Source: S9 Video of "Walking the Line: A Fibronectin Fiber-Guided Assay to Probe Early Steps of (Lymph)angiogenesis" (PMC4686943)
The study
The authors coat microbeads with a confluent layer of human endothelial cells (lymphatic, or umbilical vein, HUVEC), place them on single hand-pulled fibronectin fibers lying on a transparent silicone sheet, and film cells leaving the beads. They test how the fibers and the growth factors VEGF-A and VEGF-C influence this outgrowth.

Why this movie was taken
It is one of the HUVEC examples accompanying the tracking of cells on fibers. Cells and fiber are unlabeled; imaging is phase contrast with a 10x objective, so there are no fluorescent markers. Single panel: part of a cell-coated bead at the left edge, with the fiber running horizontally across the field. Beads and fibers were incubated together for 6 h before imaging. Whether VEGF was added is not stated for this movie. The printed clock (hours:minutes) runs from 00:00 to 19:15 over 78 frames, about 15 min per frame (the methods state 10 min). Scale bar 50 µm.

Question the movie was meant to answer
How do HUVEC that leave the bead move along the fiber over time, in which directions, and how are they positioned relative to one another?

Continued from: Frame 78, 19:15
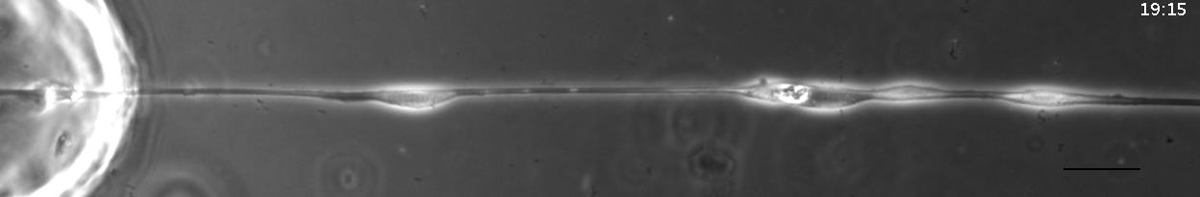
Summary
A single fibronectin fiber gives HUVEC one favoured adhesive track, confining most protrusion to two directions. Actin-driven front extension and myosin-assisted rear release, inferred from shape changes, probably drive movement. The first cell retracted at 00:45, then moved outward from about 01:15. Others emerged around 03:45, 08:00, 10:00 and 12:15, detaching without visible lasting links to the monolayer. The first two merged in outline at 08:45 and separated from 10:15, so their contact was temporary. The leader accelerated on free fiber to about 100 µm/h, then was held at a refractile body from 12:45 to about 17:15, shifting 20–30 µm back and forth around it while followers crowded behind. From 14:15, rear cells spread sideways onto the silicone, then contracted back. The leader broke free by 17:45 and ended roughly 600 µm from the bead. The third and fourth cells were still around or beside the obstacle at 19:15, while the fifth was returning toward the bead. I saw no division.

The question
Partly answered. On this fiber movement is persistently outward: about four in five 15-minute steps go outward and about one in twenty backward. The first four cells average roughly 35–45 µm/h including stalls, with bursts above 100. Reversals occur in the first cell (00:45), the held leader (13:45), briefly the fourth (14:15) and the third (15:00); only the fifth's (18:15–19:15) is sustained. By contrast, a HUVEC in another movie of the study (S8) turned round and went back roughly 340 µm. Cells travel in file (11:00), with spacing from overlap (08:45) to about 235 µm (19:15), and a follower that catches up usually stalls rather than reverses, so they form a loose file rather than a rigid chain. Identity depends on cells keeping their order through overlaps at 08:45–10:15 and 17:15–17:45. Phase contrast cannot show junctions or fine tethers. One bead with unstated VEGF treatment cannot establish typical behaviour or a growth-factor effect.

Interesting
First, the leader stayed at the refractile body for over four hours and left soon after the second cell reached it (17:15–17:45). Contact may have repolarised or pushed it, or the timing may be chance. The snag is fairly likely, as the body never moved and later cells also shortened there; the contact effect is uncertain. Test by placing inert beads on fibers, with or without followers, and imaging Rac activity.

Second, the fourth and fifth cells spread 20 to nearly 40 µm off the fiber, then withdrew (14:15, 17:15, 18:45). Serum or cell-secreted matrix could provide weak anchors. The excursions are clear, their cause unknown. Test with passivated silicone, matrix staining and traction imaging.

Third, no sixth cell visibly emerged after the fifth left around 14:30, although fiber beside the bead was free; the fifth later reversed. Local monolayer depletion or lost outward cues are possible, but one bead makes this weak. Test with nuclear labels, many beads and VEGF gradients or washout.

